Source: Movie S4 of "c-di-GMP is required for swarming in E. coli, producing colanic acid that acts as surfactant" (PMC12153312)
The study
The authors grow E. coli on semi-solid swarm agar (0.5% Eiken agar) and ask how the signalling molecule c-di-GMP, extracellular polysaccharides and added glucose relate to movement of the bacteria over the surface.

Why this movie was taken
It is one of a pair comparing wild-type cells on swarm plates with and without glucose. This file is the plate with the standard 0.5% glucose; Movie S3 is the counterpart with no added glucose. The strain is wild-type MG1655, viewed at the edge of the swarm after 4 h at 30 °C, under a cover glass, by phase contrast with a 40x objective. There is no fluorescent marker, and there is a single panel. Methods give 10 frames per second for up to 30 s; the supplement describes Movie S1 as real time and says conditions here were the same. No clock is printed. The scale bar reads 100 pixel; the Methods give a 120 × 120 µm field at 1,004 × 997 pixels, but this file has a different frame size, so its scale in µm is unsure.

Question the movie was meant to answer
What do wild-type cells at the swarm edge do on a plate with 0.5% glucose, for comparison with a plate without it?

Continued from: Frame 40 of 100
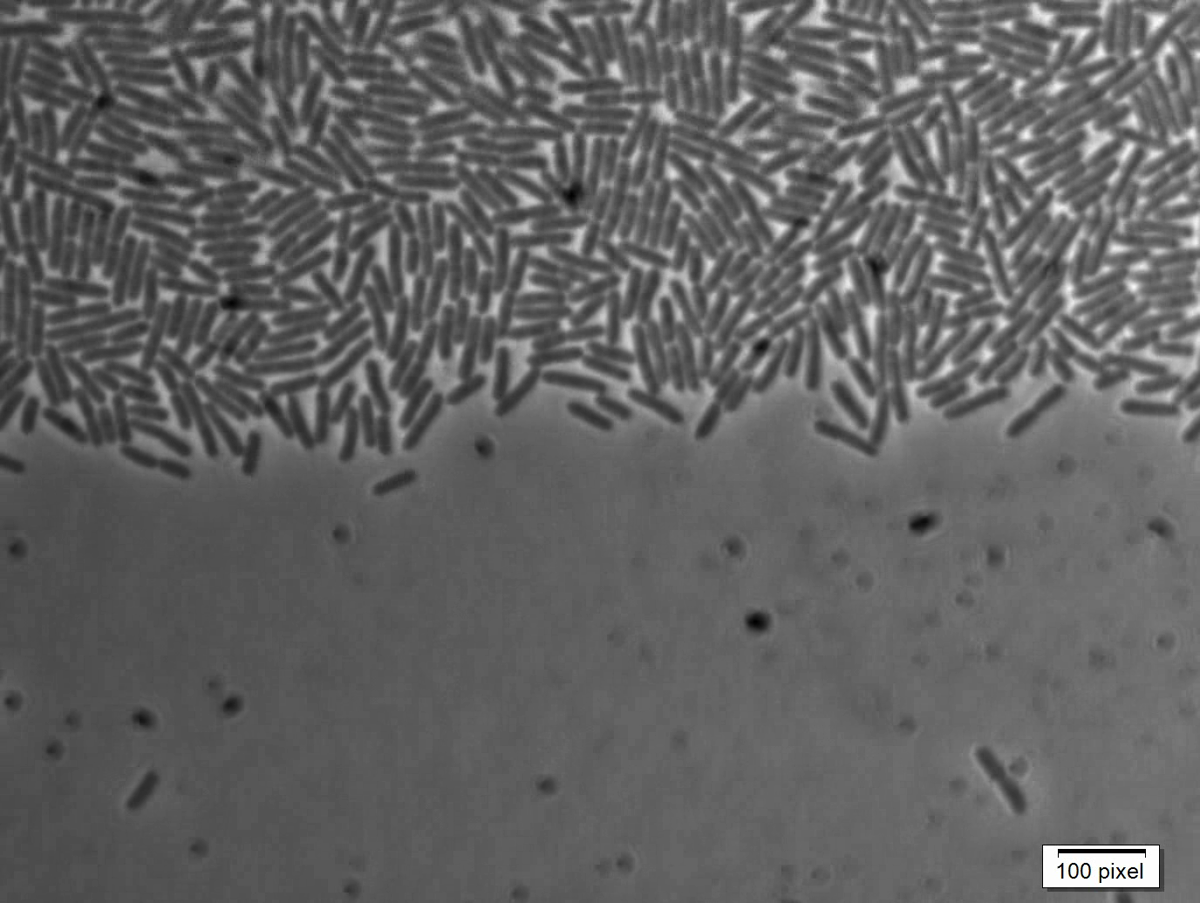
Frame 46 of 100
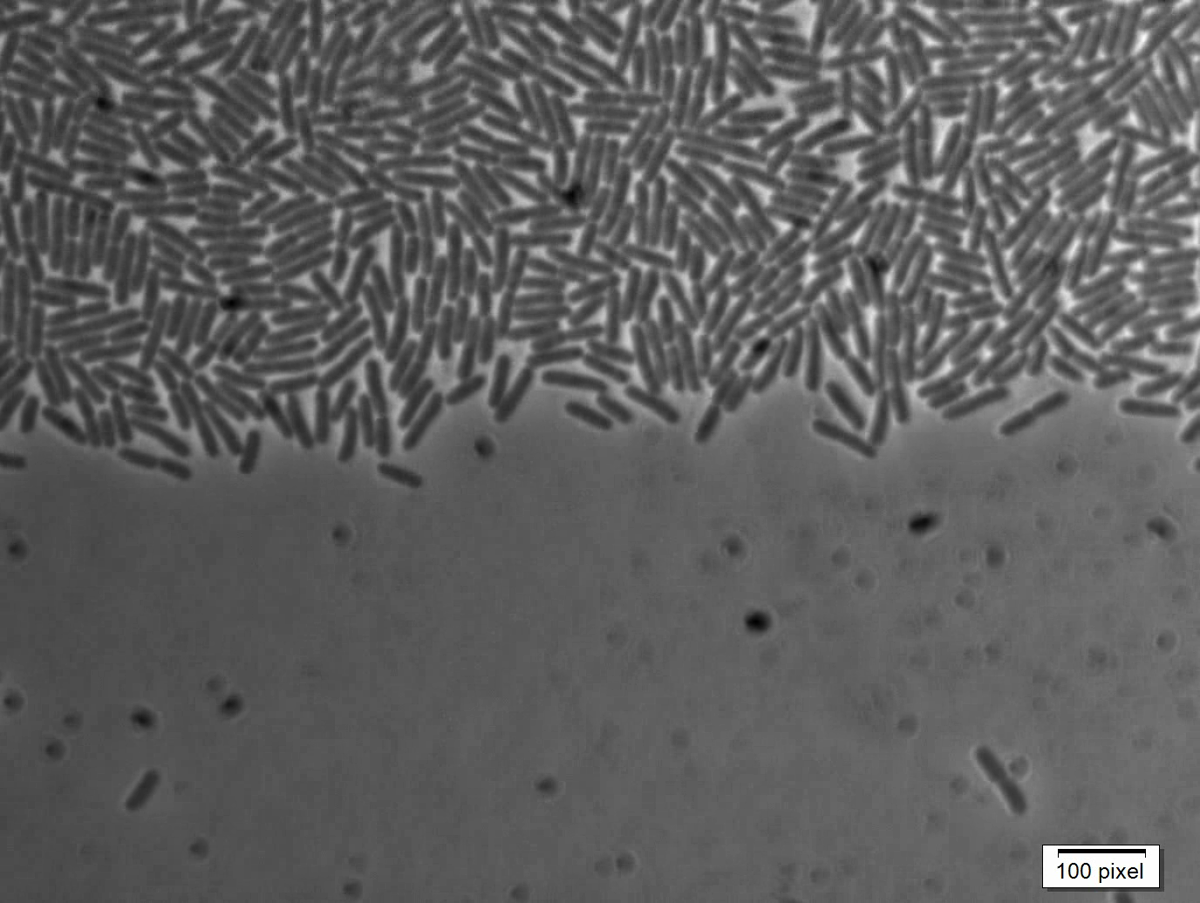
The lone rod ahead of the front swings again, by about 45° in roughly 0.6 s. It turns slowly at first, makes most of a quick flip in about a tenth of a second, then nearly stops at its new angle. Its centre shifts only a fraction of a cell length, slightly toward the sheet, while the other lone rods stay still. This strengthens the stick-and-release reading: flagellar thrust probably builds against film or surface contact that briefly yields.

At the margin, a rod swings by 15–20° until it lies almost parallel to its neighbour, closing the V between them. A constricted rod pivots by about 10° as one unit, so its halves still appear joined, perhaps late in division.

Four or five cell lengths behind the front, an upright stack partly breaks up: its inner rods tilt and mix with slanted ones, while several nearer the margin stay aligned. Swimmers may therefore be eroding the held band from behind. New liquid gaps open deeper in, but the front does not advance.

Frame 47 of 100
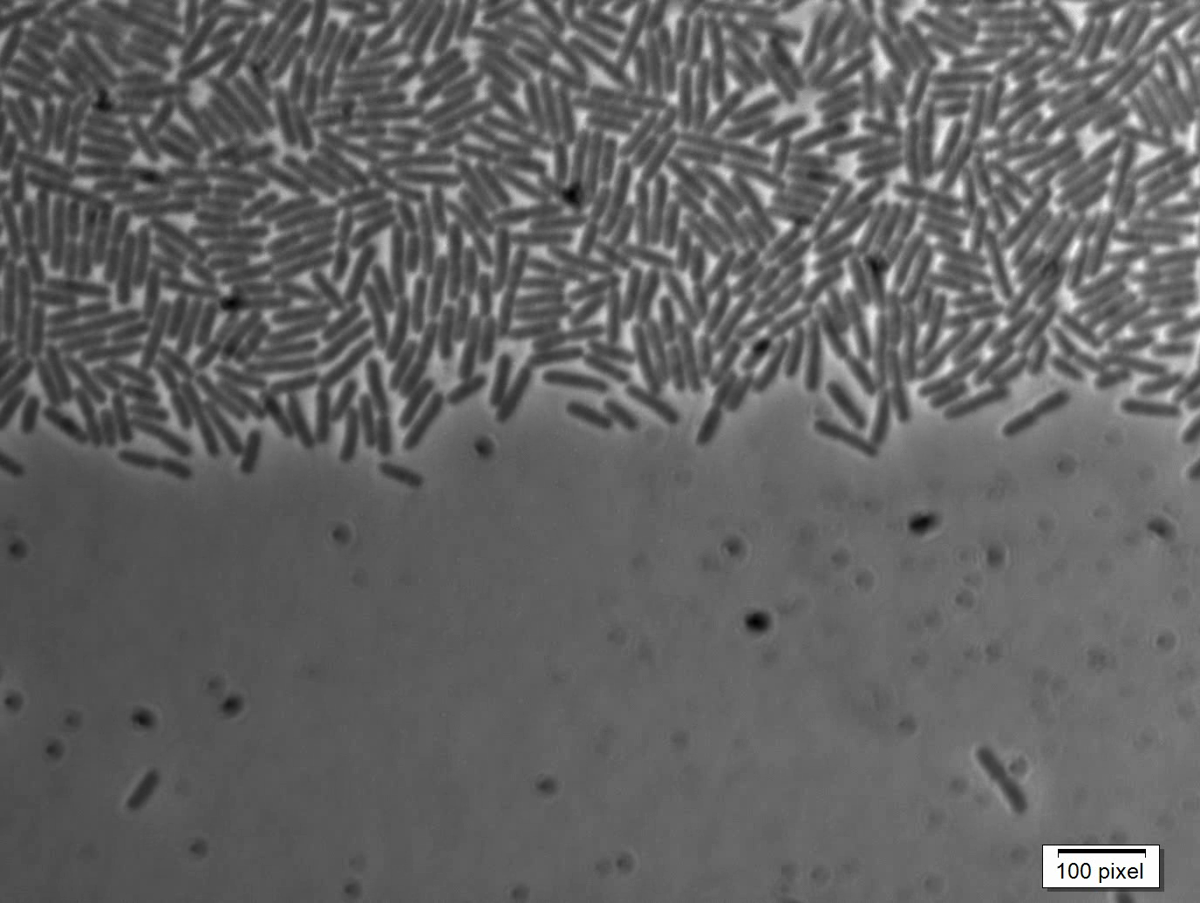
Swimming cells deeper in the sheet reorganise within a single frame, while the band behind the front holds almost every rod in place. The step is nominally 0.1 s, but interior cells change unusually much about every third frame, this one included, so it may be somewhat longer. Well behind the margin, slanted rods give way to a fan around a newly opened liquid gap, and another gap opens in a second interior patch. Individual rods there cannot all be matched between frames, so their speeds are uncertain. In other *E. coli* swarms, cells in the single-layered zone move at about 30 µm/s, some six body lengths per second (PMC7326100), so shifts of half a cell length or more per frame would fit flagellar thrust.

At the margin, a rod only partly in view swings from almost parallel to the front to a tilt of about 30°, another abrupt turn without clear escape. Its neighbours barely move, so a local cause, probably its own flagella, seems likelier than sheet-wide liquid flow. The constricted rod, the V of margin rods and the lone cells keep their angles, and the front does not advance.

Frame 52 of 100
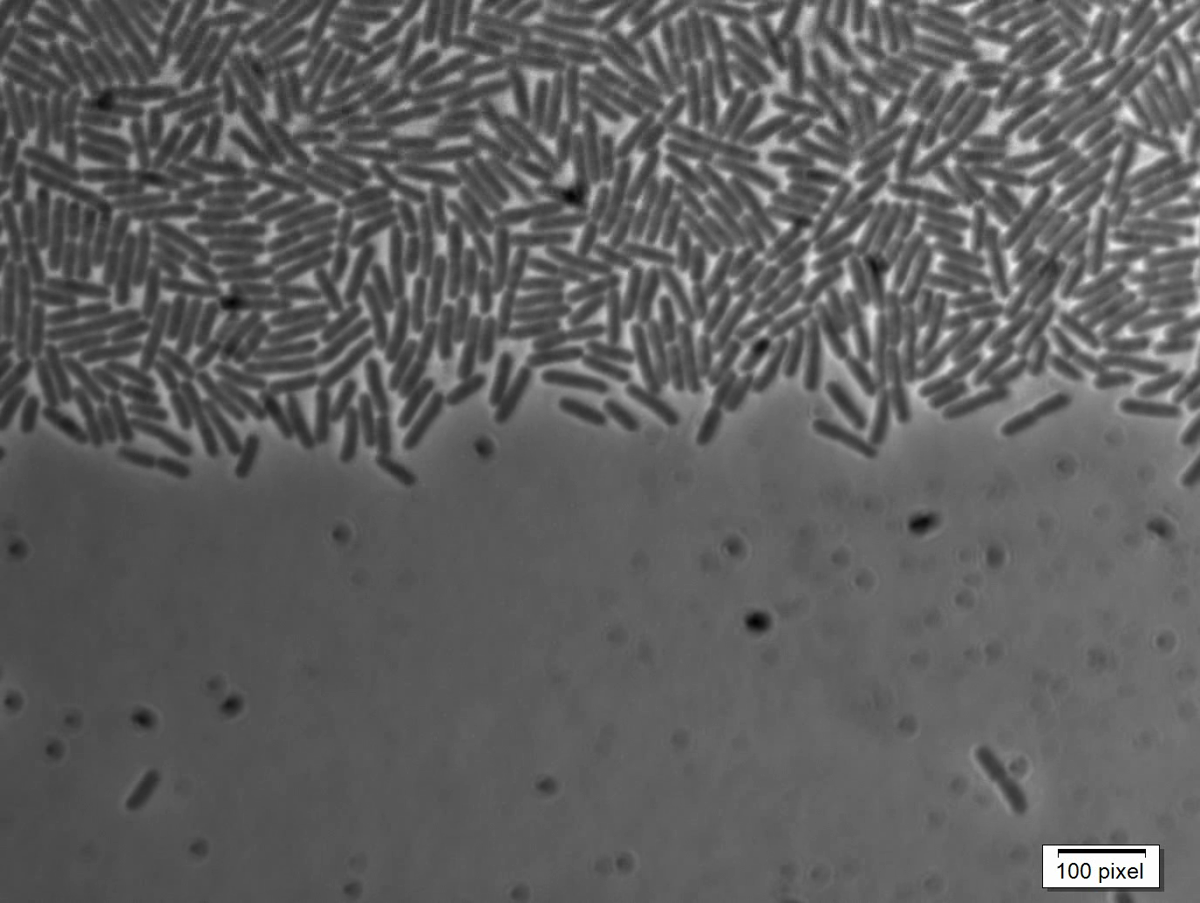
The lone rod just ahead of the front again reverses its turning, this time within a fraction of a second. Over about 0.2 s it swings 20–25° until it lies parallel to the margin, then in about a tenth of a second it flips back by nearly 40°, past its starting angle, and stays near there. Its inner end now meets a margin rod, so surface film or contact with that cell may have stopped it. In other work, jammed *E. coli* swarm cells pivot about a pinned end as the flagellar bundle rolls to the other end of the body, even in cells whose motors cannot switch (PMC7326100). Something similar could reverse this rod, as could motor reversal or elastic recoil from a loose attachment; the other lone rods stay still.

Deeper in, swimmers fill the gap at the centre of the earlier fan, and an upright stack gives way to slanted rods. Not every gap is short-lived, as I implied earlier: one triangular space persists through the interval, its bordering rods apparently propped against each other.

Most near-margin stacks keep their members; one edge rod tilts about 10° in place, and the front does not advance.

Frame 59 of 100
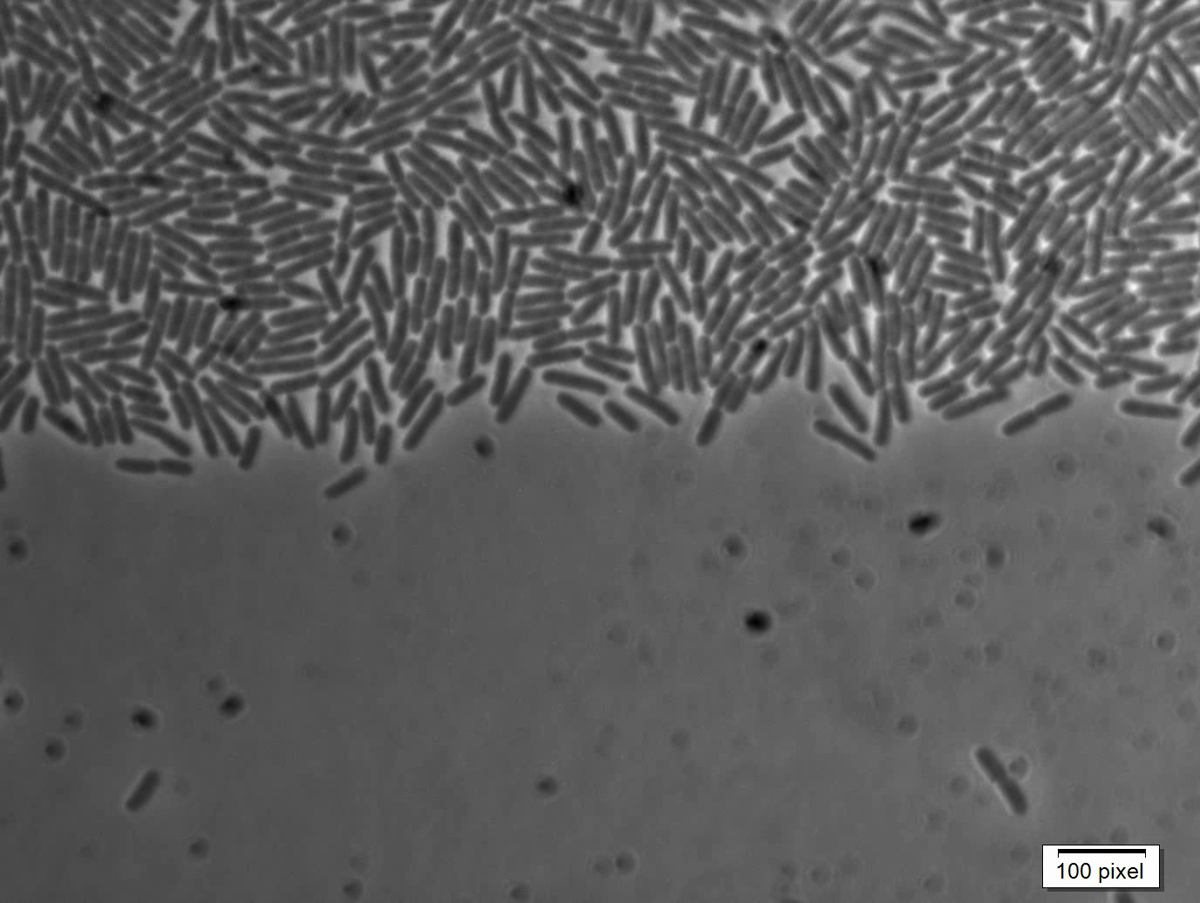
The lone rod just ahead of the front slides past the margin cell it had met, then comes free, its longest excursion so far. Over about 0.7 s it turns by roughly 65°, slowly at first and then faster as it passes through the line of the margin. It stays in contact with that cell's outer tip until the last tenth of a second. It also shifts by about one cell length, mainly along the front and slightly outward. The margin cell itself tilts by 15–20° as the rod slides across its tip and edges outward, so the contact probably transmits force between them. This argues against a fixed anchor; flagella probably drive the rod through a film too thin for free swimming. The other lone rods stay still, so broad liquid flow again fits poorly.

A second constricted margin rod, close to the lone cell, pivots by 10–15° early on, both halves together, until it lies almost parallel to the front, and it holds that angle.

Deeper in, swimmers dissolve one upright stack and assemble another beside a new liquid gap. The propped triangular gap breaks open as one of its bordering rods swings away. Most near-margin stacks keep their members, and the front has not advanced.

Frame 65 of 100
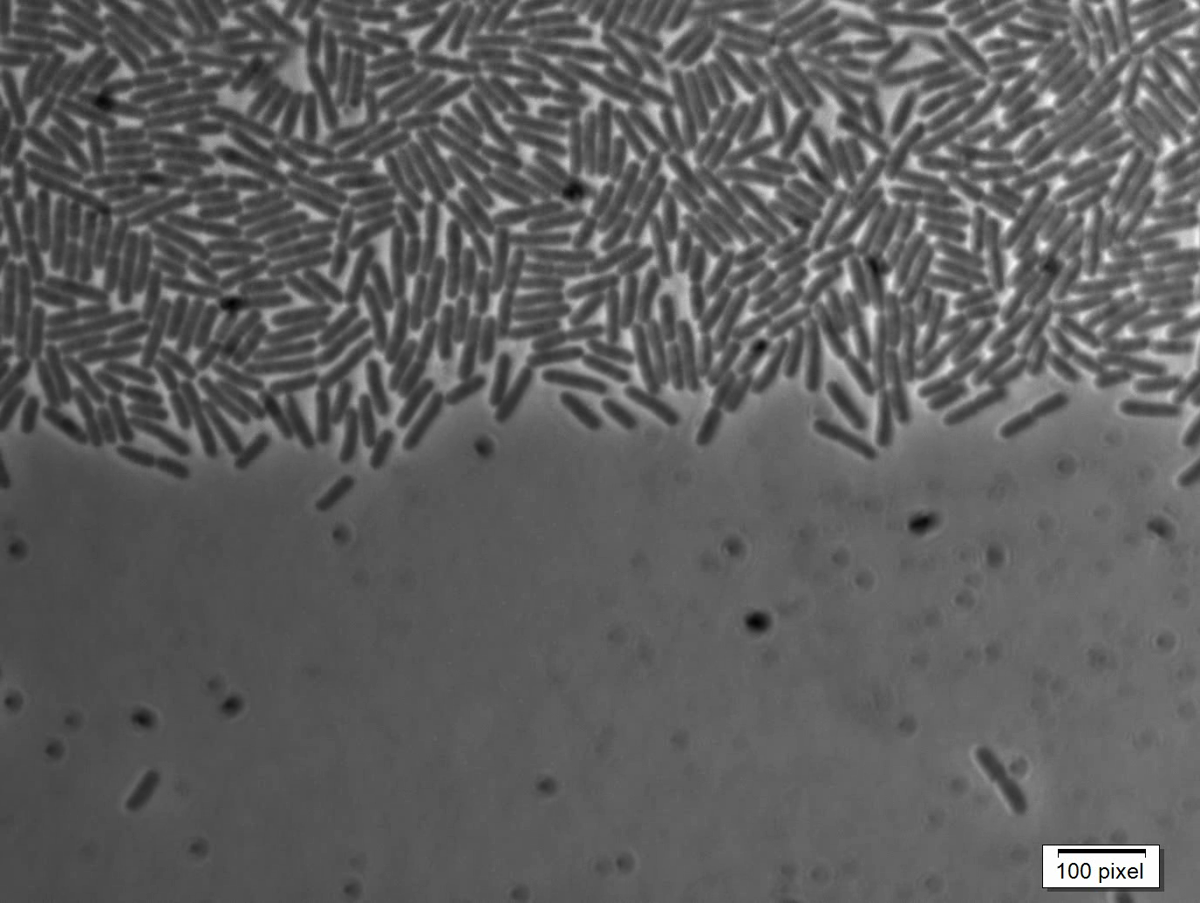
Swimming cells now unsettle the held band closer to the front than before. About two cell lengths behind the margin, sideways and slanted rods part over about 0.3 s, and the liquid gap between them stays open. Yet the upright stack just in front keeps its members and angle. The swimmers' push is probably lost within a row or so of close-packed rods, which fits crowding better than a band glued throughout. Deeper in, a fan opens around a larger gap and a new upright stack assembles.

Margin pivoting clusters along one stretch. The constricted rod near the lone cell swings back by about 15°; a nearby rod swings by about 30°, and the lone rod turns 10–15° the other way while slipping outward by about a third of its length. Their differing rotations suggest separate flagellar thrusts, perhaps where the film is slightly thicker. Elsewhere the margin and other lone rods hold still, and the front does not advance.

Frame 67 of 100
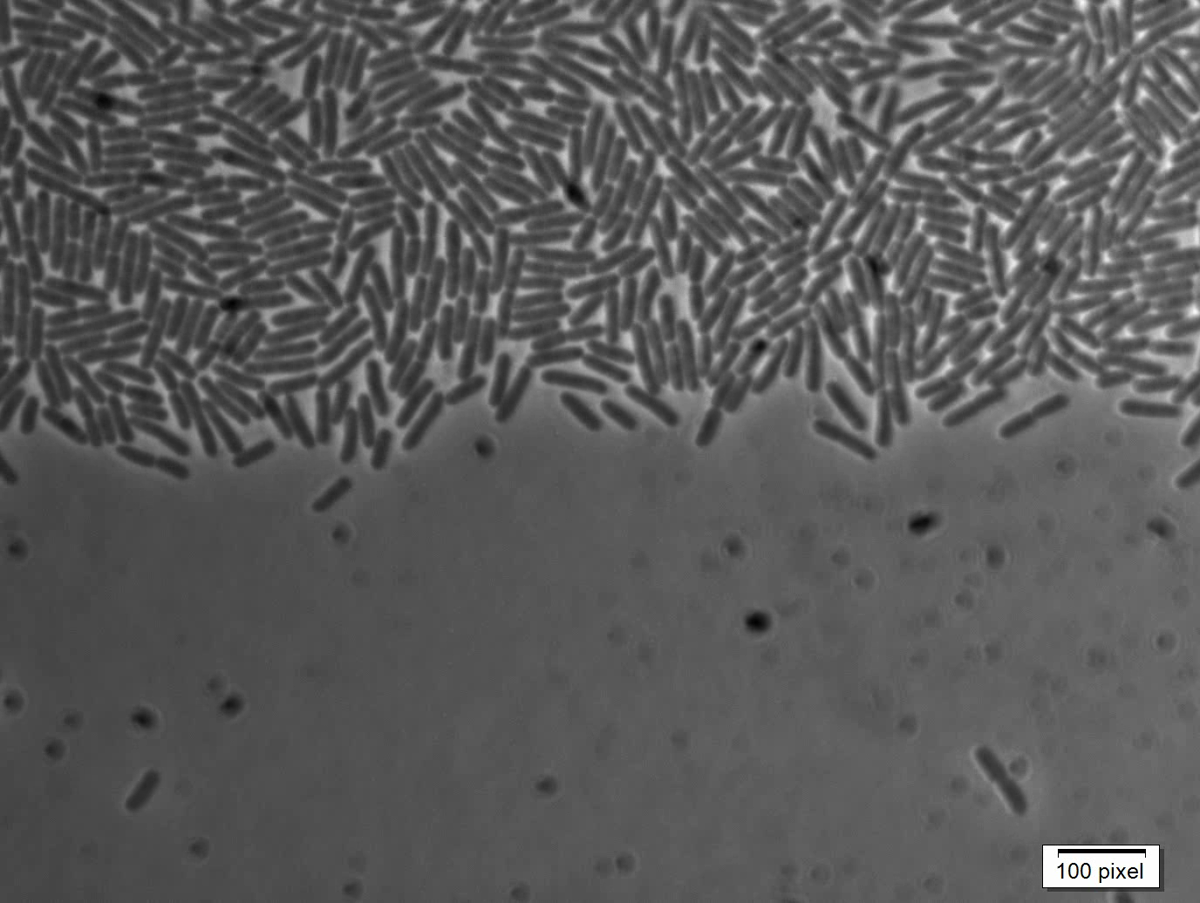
Swimming cells deeper in the sheet break up the fan noted last time within about 0.2 s and narrow the liquid gap at its centre, though part of it is still open. The fan still keeps its shape halfway through, then its rods swing or slide, and two stand upright side by side at its edge. Nearby, an upright stack tilts by roughly 10° as a group without scattering, as expected if close-packed rods turn together when pushed. Flagellar thrust with collisions probably drives both changes.

By contrast, the liquid gap about two cell lengths behind the margin stays open, and the stacks bordering it keep their members. Open space alone therefore does not mobilise the held cells; their thrust may be weak or opposed by friction and the thinning film, and polysaccharide adhesion cannot be excluded.

At the margin, the rod nearest the lone cell turns a further 15° or so toward the line of the front, still without leaving. The lone rod itself has nearly paused, turning only a few degrees, and the front does not advance.

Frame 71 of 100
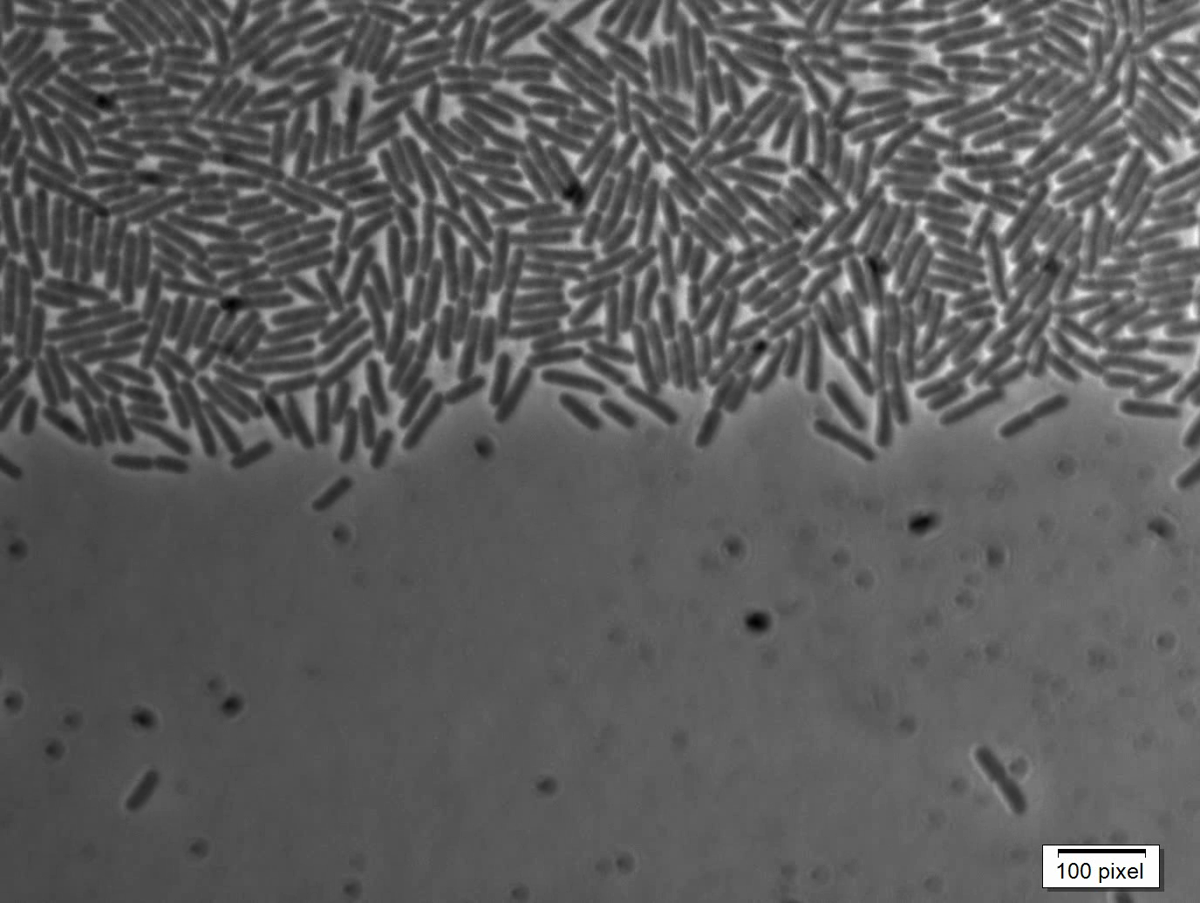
Swimming cells deeper in the sheet erode a raft from its inner end, while its outer part stays put. Over about 0.4 s, a slanted file of rods running toward the margin loses the order at its inner end: a liquid gap beside it closes within about 0.2 s, short upright rods fan out there, and a sideways stack forms alongside. The rods nearer the front keep their partners and angle, as does the fan around the upright file reaching the edge. This fits flagellar thrust reshuffling loosely packed cells but dying out within a few contacts; whether friction, thin liquid or polysaccharide holds the rest is unresolved.

At the margin, the constricted rod near the lone cell turns by only a few degrees at first, then swings by about 10° in 0.2 s, again lying nearly along the front. Its repeated back-and-forth swings suggest weak confinement with brief releases rather than drift. The lone rod ahead now pauses, and the front does not advance.

